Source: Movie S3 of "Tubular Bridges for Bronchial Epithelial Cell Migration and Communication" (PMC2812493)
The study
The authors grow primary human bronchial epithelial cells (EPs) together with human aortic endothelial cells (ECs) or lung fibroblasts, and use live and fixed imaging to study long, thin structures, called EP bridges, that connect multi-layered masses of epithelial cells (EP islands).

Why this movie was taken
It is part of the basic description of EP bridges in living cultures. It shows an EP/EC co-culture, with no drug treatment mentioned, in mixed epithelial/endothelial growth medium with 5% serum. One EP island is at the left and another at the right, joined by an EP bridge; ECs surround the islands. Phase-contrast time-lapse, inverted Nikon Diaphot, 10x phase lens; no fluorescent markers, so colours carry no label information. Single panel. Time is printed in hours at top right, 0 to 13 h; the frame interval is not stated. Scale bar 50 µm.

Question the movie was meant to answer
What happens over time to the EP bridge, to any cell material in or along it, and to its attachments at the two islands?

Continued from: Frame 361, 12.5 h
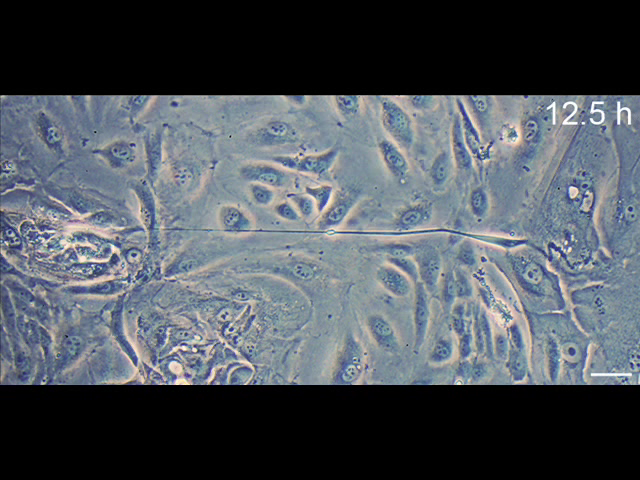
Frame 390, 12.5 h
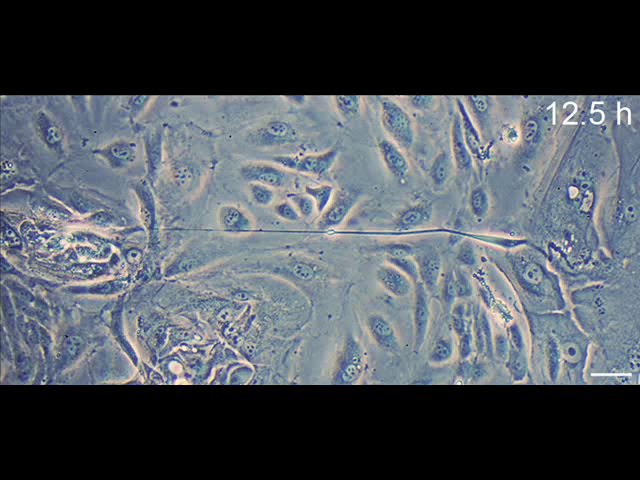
The system has not visibly changed: the spindle, the bead behind it, both attachments and the surrounding endothelial cells all hold their positions. The clock still reads 12.5 h, so this is probably one recorded image held on screen, and it does not show that the spindle has stopped at the far cells.

The still view does suggest that the far load path has changed since 9 h. The bright halo then ended at the bend, but it now continues past it along the spindle, and only the last 30 µm or so is a thin, dark, curved strand running into the ragged material among the flat cells. The bridge probably now stays raised as far as the spindle's tip and descends there, although a thick cell body would also produce a halo. The nearly straight course beyond the bend fits tension reaching farther toward the anchorage, with the bend still held sideways by a contact.

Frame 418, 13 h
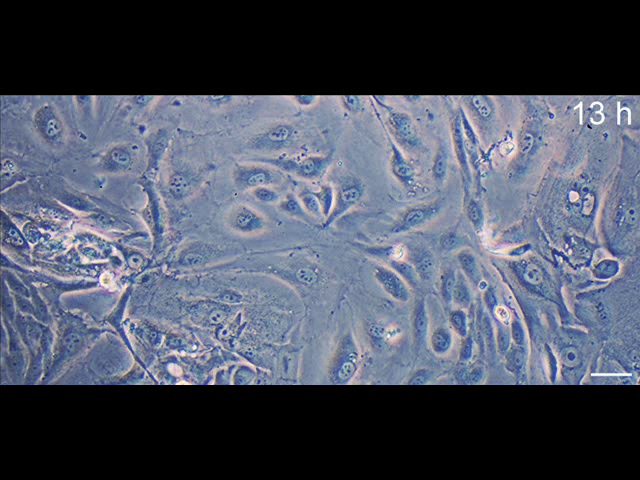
The bridge has broken or pulled free, and the tension it carried has probably drawn its material to the far end. Within half an hour the whole span is gone, with no new loose thread over the endothelial cells; the fine line below its former course follows a cell border already present at 12.5 h. A soft, bright mass now sits just behind the former spindle, probably the recoiled thick section. It is out of focus, so it probably lies above the flat cells, which supports a suspended cable.

The far anchorage outlasted the span: a shorter, dark spindle body keeps its tip where it was beside the flat far cells, consistent with a stretched cell relaxing once unloaded. The bend contact did not hold its section, so it guided the cable rather than firmly anchoring it.

The bright, rounded body at the left island's lower margin lies about 60 µm from the old root, where an elongated cell lay at 12.5 h. A gap has opened beside it, so it is more probably that cell rounding up than the left stump. A short dark process in line with the old bridge remains near the root and may be the stump, or another cell's process. Another rounded, bright body has appeared just below the former mid-span and could be a rounded cell or bridge material. The thin left span is the likeliest failure point, but neither the rupture nor its trigger was recorded.

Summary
Bronchial epithelial cells pile into islands that pull on a shared bridge, while endothelial cells move largely independently beneath it. At 0 h the bridge is already complete, about 520 µm long and straight, as expected of a cable under tension. By 2.5 h the far cells had moved outward and the bridge had lengthened. The images seem aligned on the left root, so which island moved is uncertain. By 5 h the far cells had shifted sideways, and the last stretch curved and kinked while the main span stayed straight.

A spindle of cell material that began near the left island travelled one way, about 400 µm in 12 h. Early on it was probably partly carried by the lengthening bridge, but it gained on a mark ahead of it by 2.5 h. From 6.5 to 9 h it moved between nearly fixed ends, at up to 50 µm/h, and from 10 to 12 h it averaged about 75 µm/h, so a migrating cell is likeliest. The left island repeatedly changed shape, yet its root held through 12.5 h. By 13 h the span was gone, its thick part probably recoiled to the far end.

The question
The movie answers partly. The bridge persists for at least 12.5 h, lengthens early (0–2.5 h), changes its far path (2.5–12 h) and is lost by 13 h. Material clearly moves along it from the left island toward the far cells; 0, 2, 5, 10 and 12 h show this, with 6.5–9 h the best evidence against simple pulling. The frames do not show whether it is a cell or cytoplasm, inside or on the bridge, or whether it entered the far island. Both attachments survive extensive remodelling, although the far one was briefly uncertain at 10 h. The site and cause of failure were not recorded. In another movie of this study a retracting bridge is caught at 2 h as a straight, blunt stump on one island; no such long stump is seen here.

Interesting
1. The spindle moves in one direction at uneven speed. Transport may be guided by tension or by a difference between the islands. The direction is certain here, but its cause is a guess from one bridge. Nuclear and membrane labels, tracked across many bridges, would identify the traveller and test for bias.

2. The left island alternates between a compact, refractile mass (5, 9 h) and a flatter one (8 h). Actomyosin cycles may vary the bridge's tension. The shape changes are clear, but a link to tension or transport is weak. Faster imaging with a myosin reporter, a deformable substrate and blebbistatin would test it.

3. The bridge is lost within an hour of the spindle nearing the far cells, leaving the left span thin. Moving material away may weaken the span, or the timing may be coincidence; confidence is low. Laser cutting of thin and thick stretches, with recoil measured, and rapid imaging of spontaneous breaks would distinguish these.

